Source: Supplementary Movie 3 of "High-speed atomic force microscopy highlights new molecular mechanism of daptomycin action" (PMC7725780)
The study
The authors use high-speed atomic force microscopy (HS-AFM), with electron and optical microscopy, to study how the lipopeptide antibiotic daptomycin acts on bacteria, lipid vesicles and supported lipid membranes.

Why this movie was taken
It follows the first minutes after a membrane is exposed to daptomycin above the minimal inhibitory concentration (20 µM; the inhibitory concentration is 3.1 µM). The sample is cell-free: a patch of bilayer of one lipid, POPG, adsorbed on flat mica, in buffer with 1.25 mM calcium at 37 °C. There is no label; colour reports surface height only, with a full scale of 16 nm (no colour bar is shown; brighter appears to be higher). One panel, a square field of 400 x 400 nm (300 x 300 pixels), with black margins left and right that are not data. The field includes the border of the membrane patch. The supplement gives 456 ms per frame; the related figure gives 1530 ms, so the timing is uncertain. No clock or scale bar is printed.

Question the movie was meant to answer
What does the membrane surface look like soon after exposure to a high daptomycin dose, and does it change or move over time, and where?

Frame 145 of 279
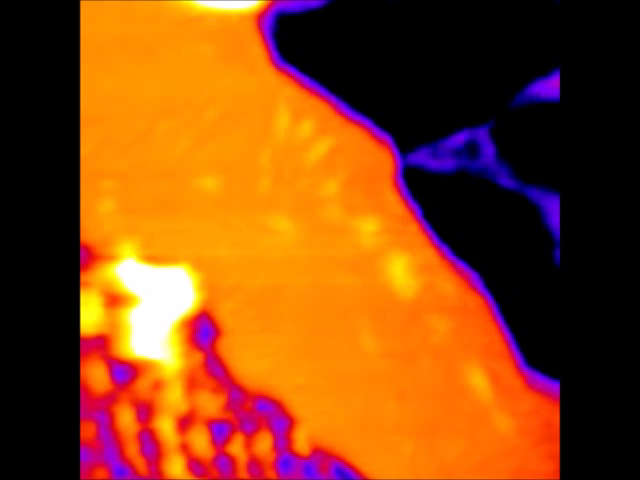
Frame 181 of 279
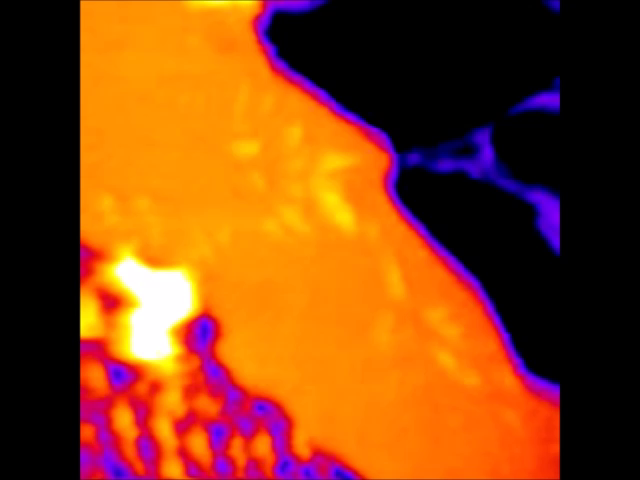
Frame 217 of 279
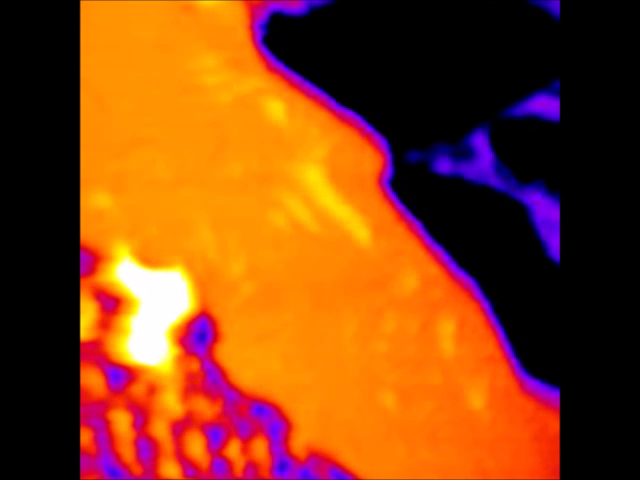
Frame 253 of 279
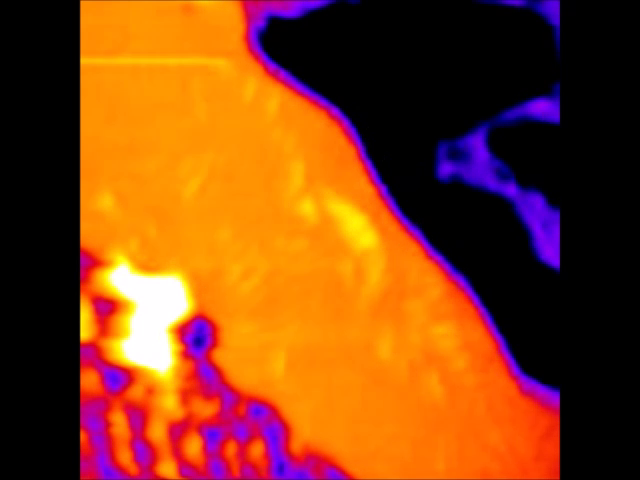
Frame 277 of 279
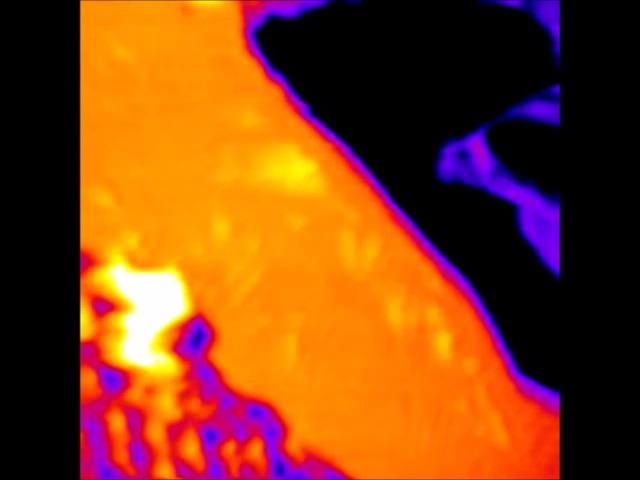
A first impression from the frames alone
Arriving ripples organise into a comb of parallel ridges, like a sheet wrinkling under compression. Seen: the branched patch becomes a long ridge with two or three shorter ridges on its inner side, all nearly parallel to the border (clearest at 206-237). By eye their spacing is roughly 15 nm, about half the 28 nm row spacing noted for the cubic lattice. The comb mostly dissolves by 253, after the notch relaxes. Inference: regular parallel ridges beside a boundary suggest buckling of compressed membrane, or a short-lived precursor of a folded or stacked phase, more than random drug clusters. A preferred spacing would be a measurable mechanical property.

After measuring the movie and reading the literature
Drug-induced membrane ripples crowd near an edge
In one movie of a lipid membrane exposed to a high dose of the antibiotic daptomycin, two small ripples drift together toward a taller ridge near the membrane's edge and briefly look like a comb before the pattern breaks up; the paper already reports these moving ripples and their usual spacing.

The limits come first. This is one comb of three elements in one movie, and the decisive tests (rotated scan, varied tip force, dose or calcium, another edge site) cannot be run on it. What is seen is position and height; cause is untested.

At a high daptomycin dose the POPG patch carries small moving ripples. The reader saw some of them form a comb near the border and suggested wrinkling under compression, with a preferred spacing.

The comb is real. Among 93 distinct scans, ridges at 42-56 degrees lie beside a border at 48-49 degrees over frames 188-254, well above quiet noise of 0.16-0.18 nm. They are oblique to the scan lines, and other ripples in the same scans point elsewhere.

The spacing does not behave like one wrinkle wavelength. The blob and thin ridge keep 18.3 +/- 1.2 nm between them, while the gap from the thin to the tall ridge closes from 47 to 18 nm. The fixed gap held in 27 of 27 analysis settings and the closing gap in 24 of 27; the three failures lie at one end of the ridges with the steepest line. The inner ridges move about 0.8 nm per scan borderward; the tall ridge stays put in the image, though it creeps borderward relative to the drift marker. Around frames 245-251 the thin ridge is lost into the tall one. The blob remains separate at 254. Meanwhile the border moves in by about 20 nm.

The fixed gap is close to the published one. Fig. 6b shows this scene, gives a 15 nm ripple pitch and draws a ridge moving at the comb's place; equilibrium pitch is 13.1 +/- 0.9 nm. A likely vertical stretch of the movie, judged by eye, would bring 18.3 down to 15.7-16.9 nm.

Two results go against a tidy story. Ridge pairs elsewhere in this movie show a broad spread, not a sharp spacing (104 detections), though the test is weak. And over the whole movie roughness rises with notch depth, as compression would predict; the scan-to-scan link is absent.

The authors already propose that humps relieve lateral pressure and aggregate into the ripple-like phase, and show two humps moving near a border at low dose. Melittin ripples in DMPS have a similar period. So the finding is mostly the paper's own ripple motion. What remains is a single crowding event against a taller ridge, worth a look at other edges but not a mechanism.

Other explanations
1. Single-wavelength buckling of a compressed sheet, about 15%. For: ridges parallel to the border; border moving inward; the paper argues that insertion raises lateral pressure. Against: the outer gap varies 47-18 nm while the inner is fixed; ridges translate rather than appear together; ripple roughness does not follow notch depth scan to scan (Spearman 0.13, p = 0.38). The whole-movie correlation is -0.35, p = 0.0005, which with my sign means rougher when the notch is deeper; this goes against my reading, but both drift in time. Compression could still drive the crowding.
2. Precursor of a folded or stacked phase, about 5%. For: tall ridge about 3 nm over the plateau. Against: no stack follows; the patch rearranges.
3. Scan, filter or tip artefact, about 5%. For: line levelling may deepen the dark flanks; the tip can texture supported DOPC at about 20 nm, and force was not varied. Against: oblique ridges, several orientations per scan, coherent motion opposite to drift.

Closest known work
PMC7725780 (opened; source, nearest): same ripples, pitch, direction of motion and a hump-aggregation model. Left over: crowding of 2 ripples against a taller ridge, and its timing.
PMC11677270 (opened): melittin ripples in supported DMPS, 12 +/- 3 nm period, 0.6 +/- 0.2 nm high; similar scale but stable for hours, other peptide and lipid.
PMC3645725 (opened): simulated Euler buckling from peptide-added area; amplitude scales with system size, no moving train.
PMC5529180 (opened): about 20 nm tip-stress texture in DOPC, promoted by calcium; no drug.
PMC9733850 (search abstract only): buckling delamination of compressed stacks.

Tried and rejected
Whole-field autocorrelation for a pitch found no usable peak even on the visible comb, so that null carries no weight. Ridge-pair detection elsewhere gave a broad spread and does not support a sharp spacing. Phase correlation gave near-zero drift at one corner and disagreed with the aggregate; I used the aggregate centroid. The first profile line missed the innermost ridge. My first draft said successive ripples merge; scan-by-scan images support one at most, so this was withdrawn.

